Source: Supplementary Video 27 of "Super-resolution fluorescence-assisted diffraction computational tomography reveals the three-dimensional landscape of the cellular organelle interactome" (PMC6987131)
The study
The authors build a microscope combining label-free 3D optical diffraction tomography (ODT), which maps refractive index, with 2D fluorescence structured illumination microscopy, and use it to follow organelles in live cells, including low-index vesicles they call dark-vacuole bodies (DBs).

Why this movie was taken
It is one of the examples for Figure 5 on DB behaviour (panel n, by file order and timing). Cells are untreated and unlabelled, presumably COS-7 (not stated for this panel). Single grey panel, ODT only, apparently one Z plane; brightness is refractive-index difference (Δn -0.013 black to 0.027 white). In the paper's ODT images, lipid droplets are the brightest vesicles, late endosomes/lysosomes are larger and less bright, mitochondria are worm-like, tubular ER is dim, and DBs are darker than cytosol. Clock in min:s, 00:00 to 16:35; 200 frames, about 5 s apart (1.22 s acquisition plus 3.78 s interval). Scale bar 1 µm.

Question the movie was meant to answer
Does a DB come into contact with other organelles over time, and if so with which ones and for how long?

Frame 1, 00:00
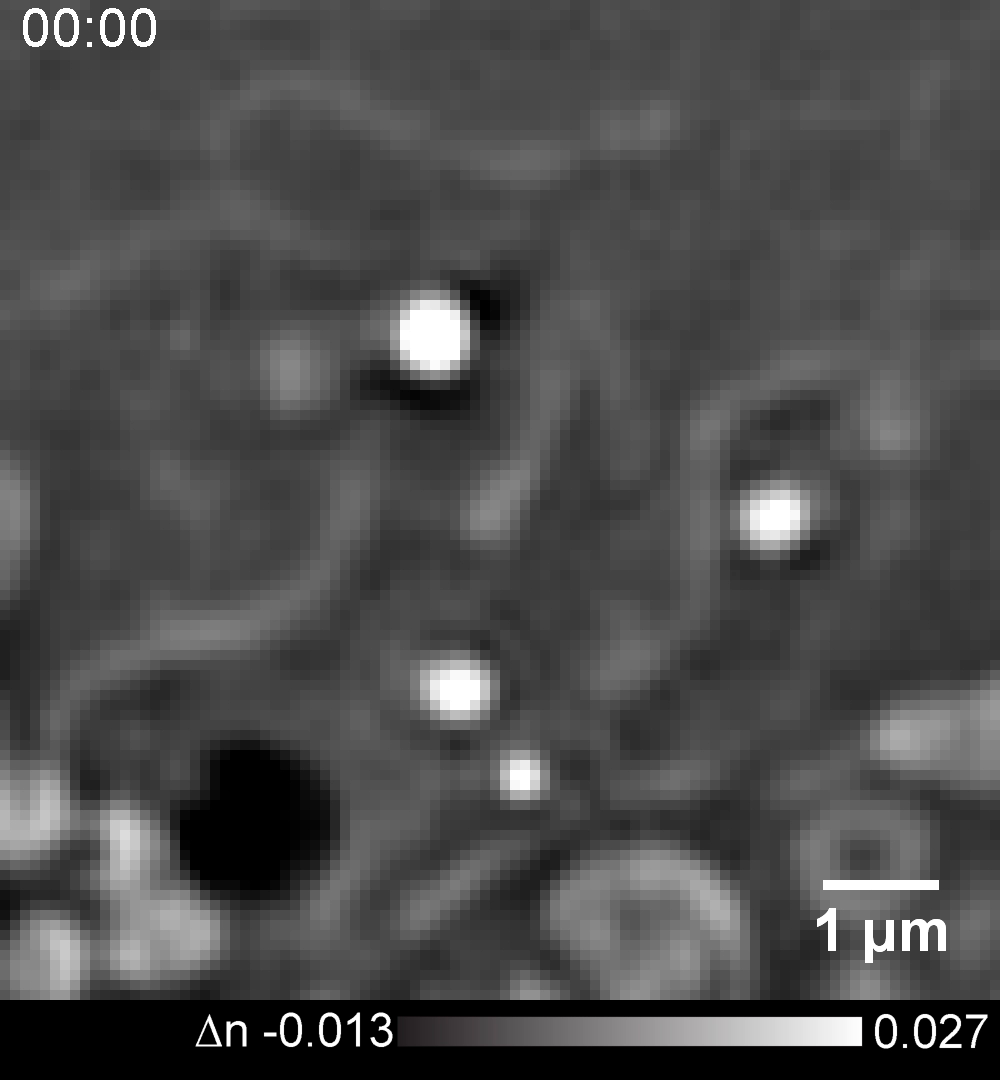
The system is a small patch of cytoplasm in a living cell, where membrane organelles share crowded space and meet by motor-driven transport along the cytoskeleton, by diffusion and by tethering at contact sites. Contrast comes from refractive index, which mostly reports how concentrated protein and lipid are. The dark-vacuole body (DB), about 1.4 µm across, falls well below the cytosol, so its lumen is probably watery and poor in solutes, as in a swollen fluid-filled compartment; its identity cannot be read from index alone. Four compact, very high-index spheres are lipid droplets, packed with neutral lipid. Dim, worm-like mitochondria wind between them, one curving from near the largest droplet down toward the DB's neighbourhood. Larger, moderately dense bodies fit late endosomes or lysosomes; some have dense rims and paler interiors, suggesting uneven content.

At the start the DB is round and smooth, as expected of a vesicle whose membrane is not being pulled or squeezed strongly. It already lies against or very near a cluster of lysosome-like bodies, while the nearest lipid droplets stand about a micron away. One plane at this resolution shows proximity, not tethering, so the test is which neighbours stay with the DB as everything moves. The thin dark crescents hugging the largest droplet may be diffraction effects rather than small DBs.

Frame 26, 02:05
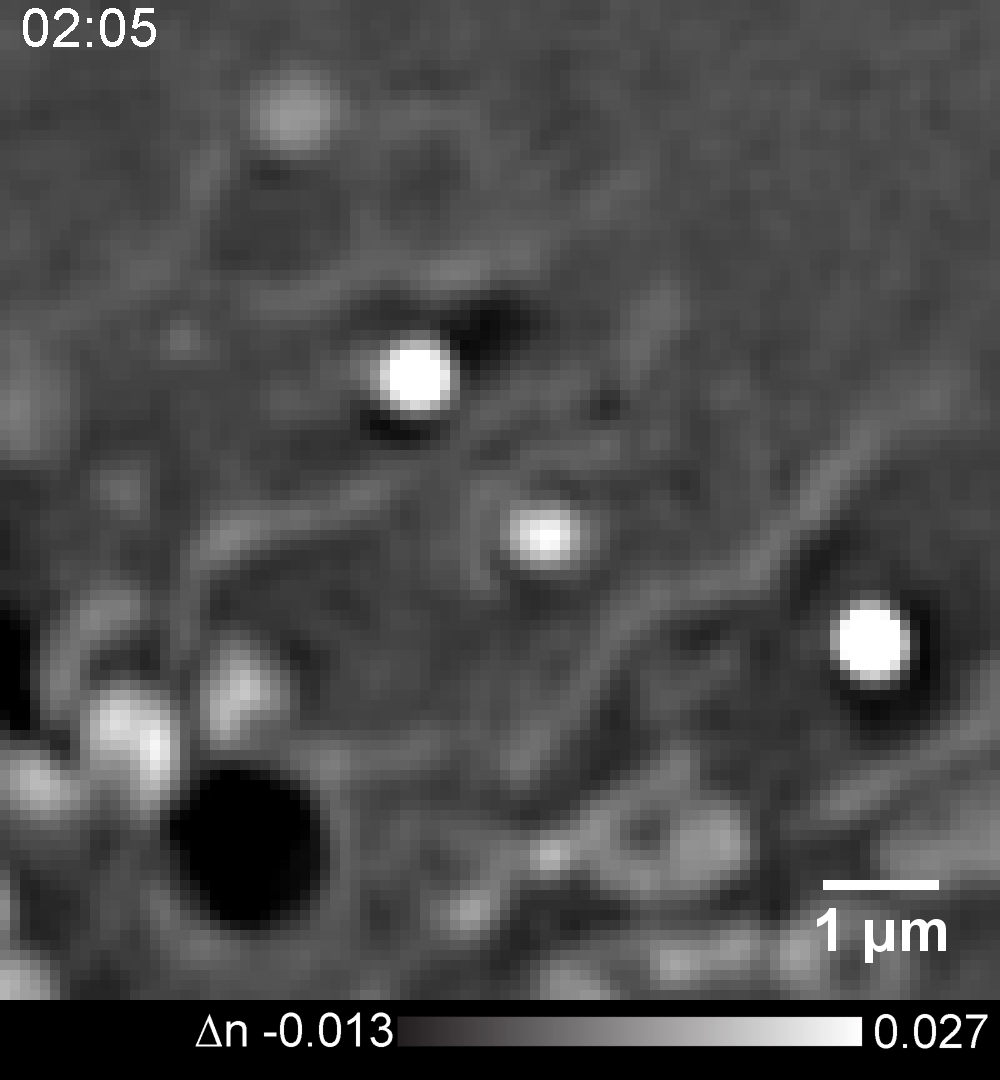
The DB keeps lysosome-like company while the rest of its neighbourhood turns over. It jitters back and forth by up to about a micron yet ends close to where it began, still round and about 1.4 µm wide, so it shows no sign of swelling, shrinking or fusing. The larger bodies below it separate within the first 40 s, but a small dense body sits against or very near it in each view, first on its lower left, then its left side and finally its upper side. If this is one organelle, it is rolling or sliding around the DB, which would suit a loose tether or shared tracks better than a fixed junction; a swap of partners is also possible. By 02:05 a second, denser body also abuts its upper left.

The lipid droplets never reach the DB, and the nearest one moves away, arguing against a stable droplet contact so far. A mitochondrion arches over the DB early, then straightens and shifts, probably through cytoskeletal pulling, without visibly holding on.

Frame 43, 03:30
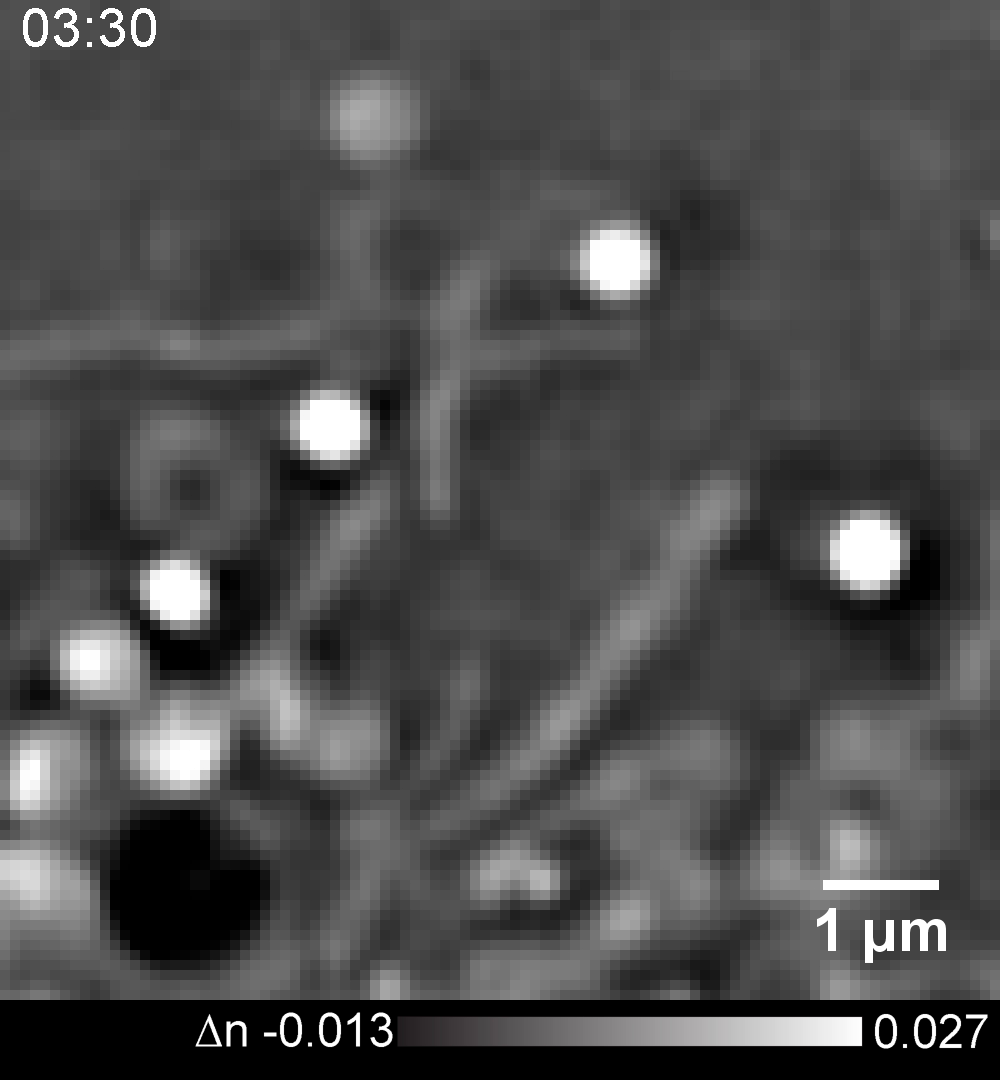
The DB makes an excursion and returns, exchanging one lysosome-like companion for another on the way. It moves about 1.4 µm away from the cluster by 02:20 and lingers beside the mitochondria until 03:00, when it retreats about 2 µm within 15 s. Such displacement suits motor pulling along microtubules, or bulk drag, better than free diffusion. The first companion trails behind at 02:20, touches the left side at 02:25 and sits at the upper right from 02:30 to 02:45, probably one body rolling round the DB. By 02:55 a denser body from the cluster has closed onto the left side. The DB swings under it, so that it caps the top by 03:05, and it then stays 1.0–1.2 µm from the DB's centre through 03:30. Between 03:10 and 03:20 this body travels about 1.3 µm with the DB while a neighbouring lysosome-like body and droplet shift much less. That points to a physical link more than to shared drag.

The lipid droplets behave differently. One runs about 3 µm away from the DB between 02:50 and 03:15, initially beside a lysosome-like body that it outpaces, then turns back. Another joins the lysosome-like cluster without reaching the DB. The DB stays about 1.4 µm wide, so these encounters leave no visible sign of fusion.

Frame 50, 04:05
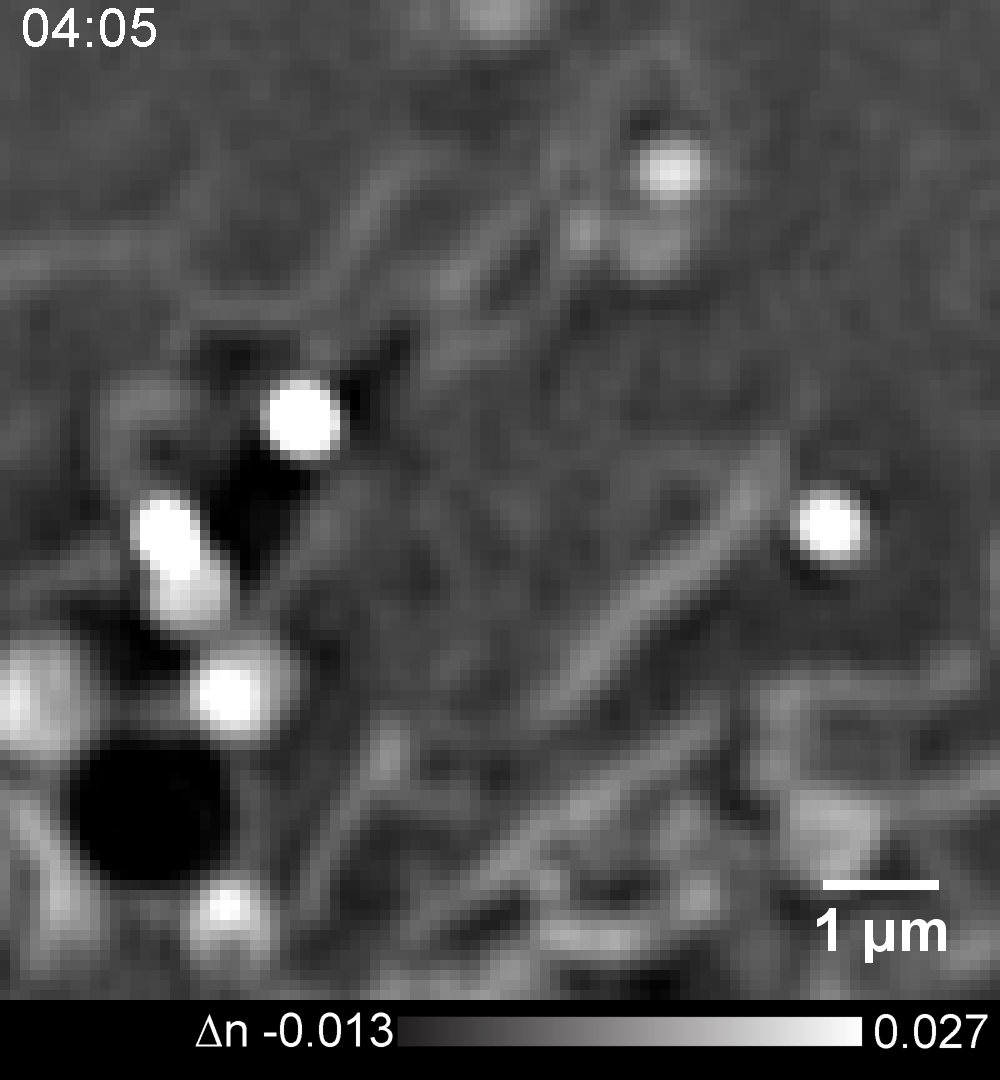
The DB now keeps one lysosome-like partner: the dense body that reached its left side at 02:55 and capped its top by 03:05 stays against it in view after view to 04:05, about 70 s in all. It sways to the upper left by 03:40, then slides nearly 50° to the upper right by 04:05. Sustained apposition while sliding would suit a loose tether, though crowding could also hold them together. When the DB steps about 0.5 µm between 03:55 and 04:00, this partner, another lysosome-like body and the nearest lipid droplet move the same way while more distant droplets do not, so local cytoskeletal pulling or drag probably shifts the whole cluster. Further bodies reach the DB's lower left from about 03:40 and its lower right by 04:00, making contacts multiple.

That nearest droplet instead repeatedly meets a different lysosome-like body, ending pressed against it, and still stays more than a micron from the DB's edge. Nearby, a ring opens into an arch, probably a curled mitochondrion unbending. The DB remains round and unchanged in size, again giving no sign of fusion.

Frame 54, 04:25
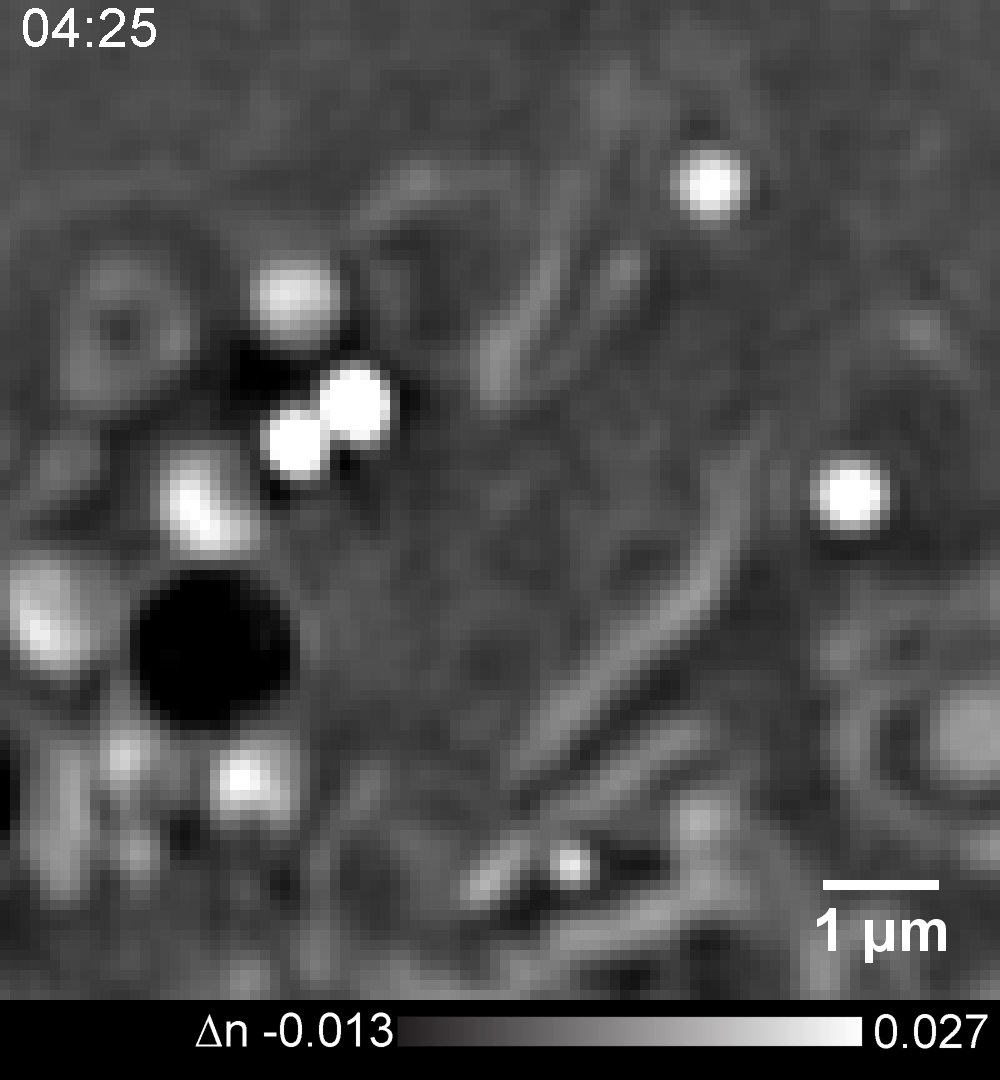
The DB again moves as a unit with its lysosome-like partner, strengthening the evidence for a physical link. It rests until 04:10, then travels about 1.5 µm toward the droplets, mostly in two jumps before 04:15 and 04:25, a stop-and-go pattern suiting intermittent motor pulling or cytoskeletal drag. Throughout, the partner's centre stays 1.1–1.2 µm from the DB's while it slides roughly 40° back over the top, extending this contact to about 90 s. A flexible tether would explain both, though shared drag remains possible. The lower body is looser: left behind at the first jump, it opens a clear gap, then catches up nearly to contact by 04:25.

The small lipid droplet shifts from its lysosome-like neighbour to the largest droplet, touching it from 04:20; the two remain distinct, so there is no sign of coalescence. Its former neighbour is probably the body 1.6 µm away at 04:25. The DB has closed on the droplets to about 0.9 µm without touching, and still looks unfused. The arched mitochondrion appears to curl back into a ring.

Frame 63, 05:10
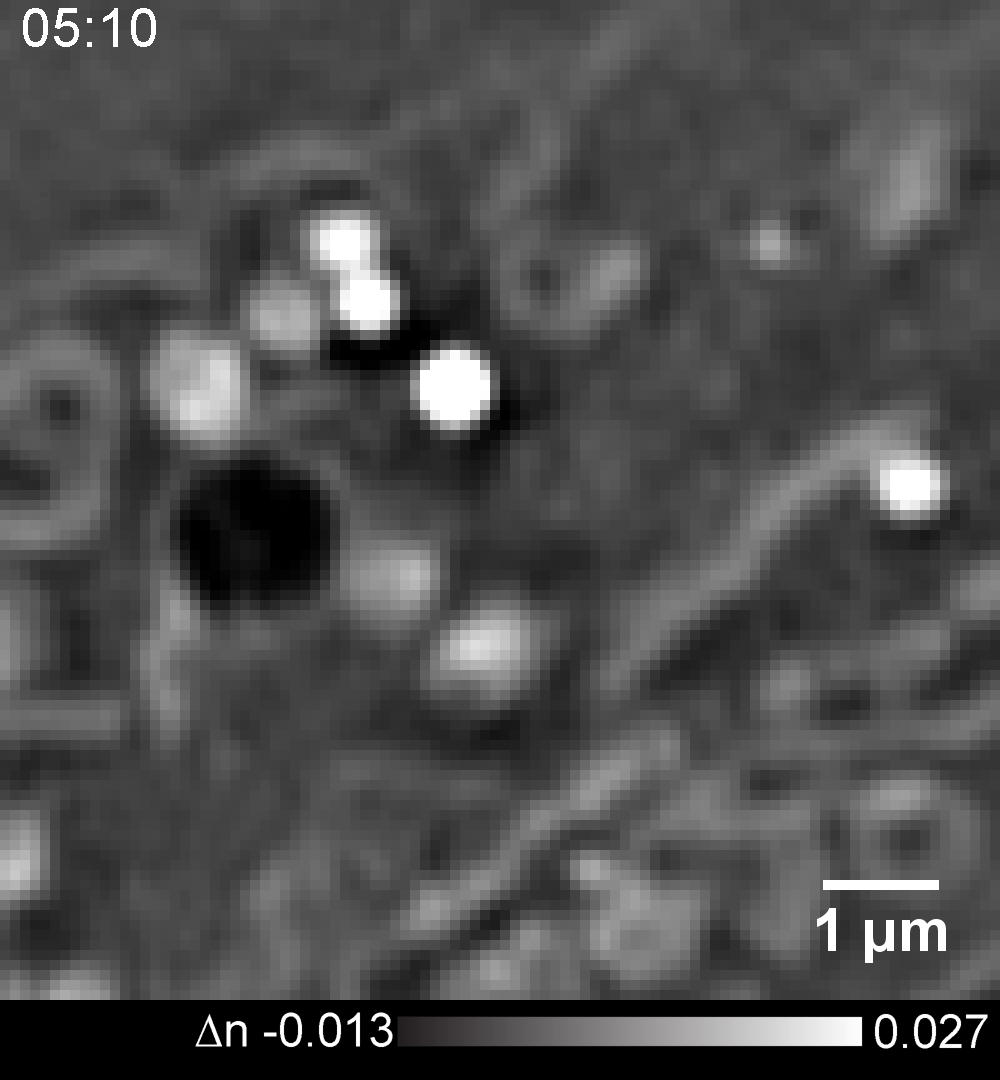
The DB keeps lysosome-like bodies around it, but its favoured partner is no longer clearly a single one. The capping body stays against it until 04:50, about 115 s in all, sliding to the upper left as the DB drifts back 0.5 µm and reverses. By 04:55 the top is vacant and a body sits on the left; this may be the partner rolling round, or the left-hand neighbour moving in. A body is again at the upper left at 05:10. The lower body swings round to the right and leaves. Another sits under the DB from about 04:35 to 05:05, then has moved round to just off its right side by 05:10, while a mitochondrial strand reaches the lower left. Loose, renewable attachment now seems likelier than a fixed junction.

A second DB approaches to roughly 0.3 µm at 04:35, then leaves view without visible contact.

The paired droplets pivot but stay distinct, joined by a lysosome-like body from 04:35. A distant droplet apparently travels about 3 µm toward them after 04:55, suiting motor transport, yet none touches the DB. Its lumen looks slightly less dark, perhaps from a focal shift.

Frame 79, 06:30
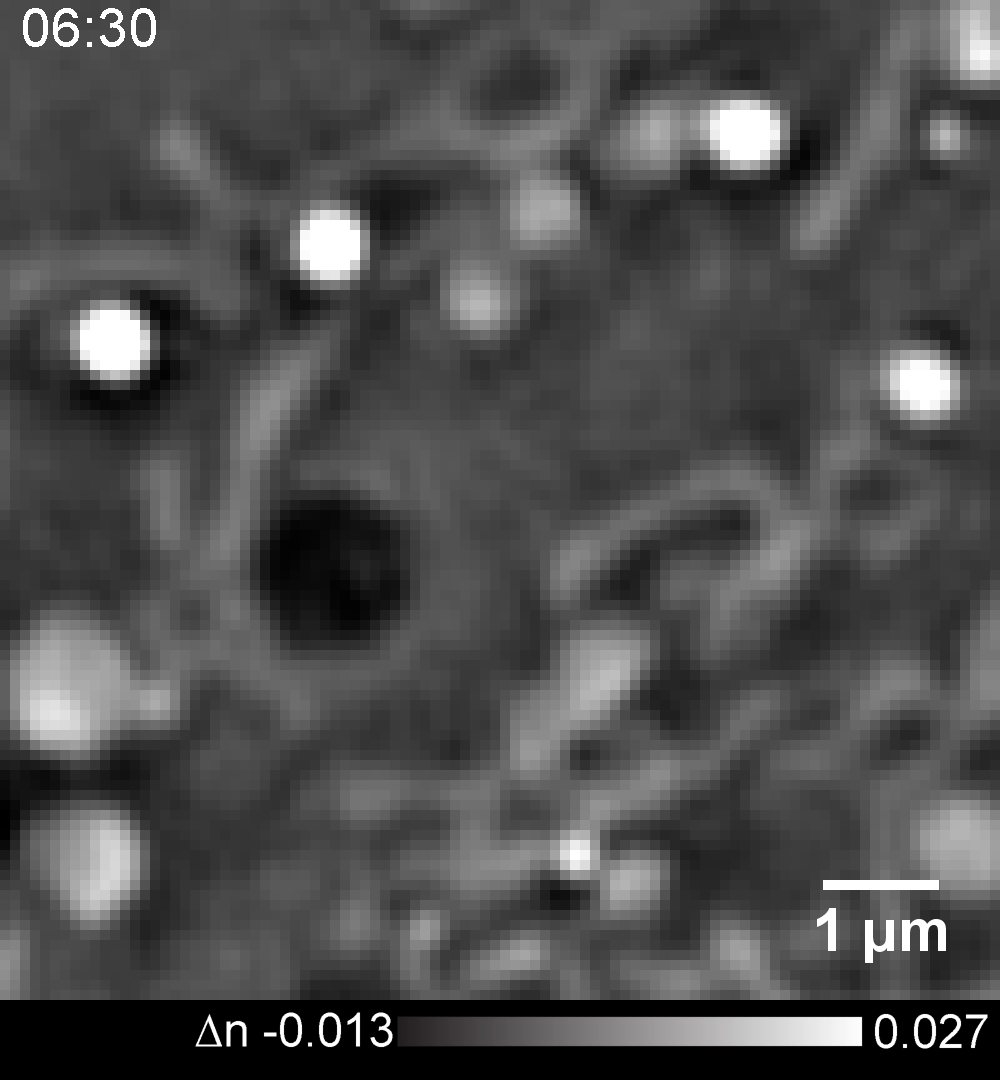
The DB loses its close lysosome-like company in this plane, and a mitochondrion becomes its nearest neighbour. By 05:25 the body at its upper left is probably up beside a droplet, while the one on its right lifts off and is probably the body hovering at its upper right by 05:30. Another touches the underside at 05:35 and is gone 5 s later. The hovering body, joined by a second from 05:40, comes close to the DB's top at 05:55, lingers until about 06:10, then recedes to more than 1 µm from its edge. The lysosomal contacts are therefore renewable but not obligatory, though partners outside this plane would be missed. Mitochondrial material lies against or very near the DB's lower left in view after view from about 05:10; a strand drapes down the left side by 05:55, hooks under it at 06:15 and remains close at 06:30. One strand cannot be followed throughout, and while this persistence during the DB's drift and partial return would fit a tether, shared drag or simple crowding would too.

The paired droplets separate by 05:25, so their contact was reversible. The largest travels about 3 µm away by 06:05, suiting motor transport, and no droplet reaches the DB. The DB stays round and nearly the same size, so there is still no sign of fusion.

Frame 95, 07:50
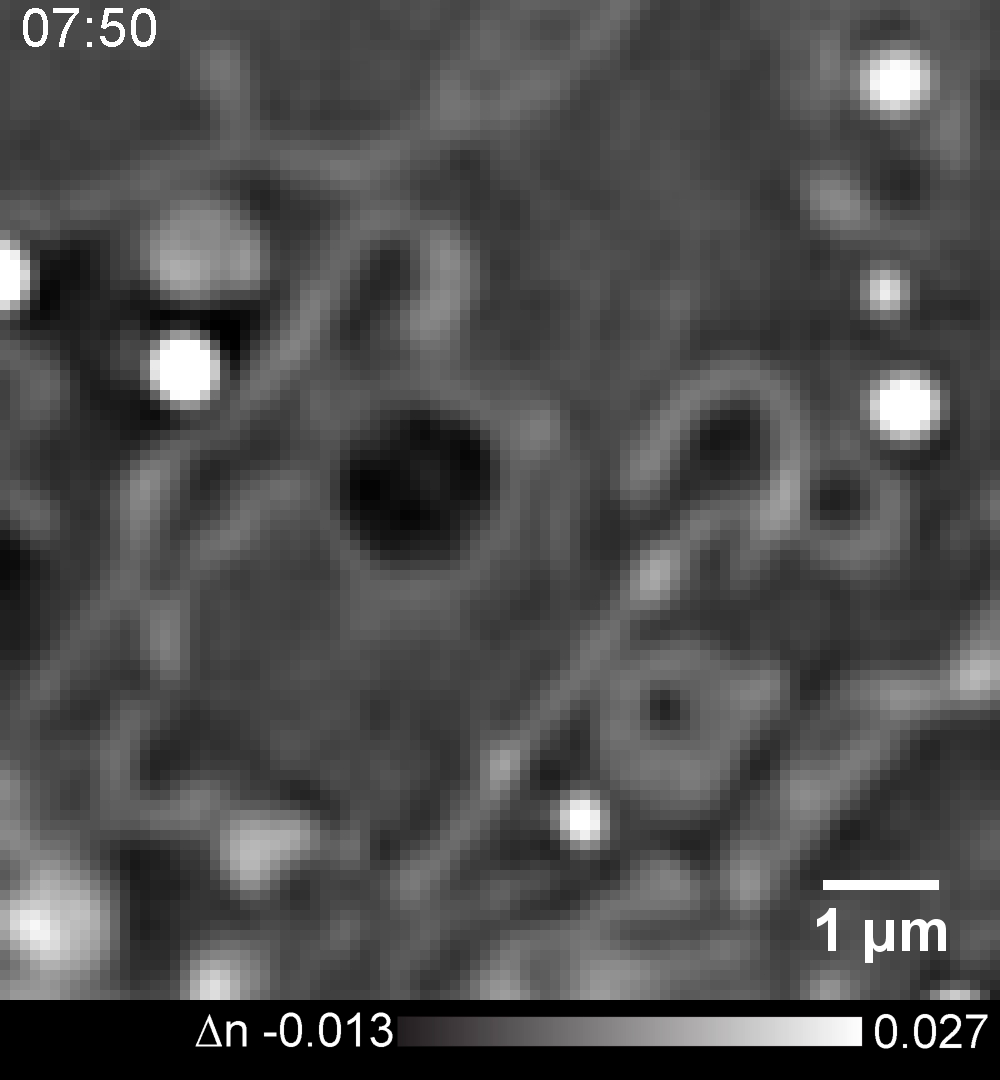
The DB resumes shuttling while mitochondria keep changing places along its left side. Between 06:55 and 07:25 it drops about 1 µm and drifts sideways, then travels about 2 µm back past its start by 07:50; such a quick reversal again suits motor pulling or cytoskeletal drag. A dense spot, either a mitochondrial swelling or a small lysosome-like body, stays near the upper-left rim from 06:35 to 07:05 and follows the DB about 0.9 µm during the last 10 s. A dense mitochondrial end abuts the rim at 07:10, and similar dense pieces lie beside it through 07:30. A strand end is close at 07:45, but the gap is about 0.3 µm by 07:50. The mitochondrial company thus survives part of the journey, which keeps a loose tether possible, though its changing members favour repeated encounters or shared drag.

A lysosome-like body comes down onto the top of the DB at 07:05 and is no longer recognisable there at 07:10, a brief encounter. Another small dense body is close to the upper right at 07:50, perhaps a new contact beginning.

Two droplets come close near 06:45 and separate by 06:50; one later lies against a lysosome-like body. A droplet below the DB gets within about 0.8 µm but never touches. The DB stays round, with no sign of fusion.

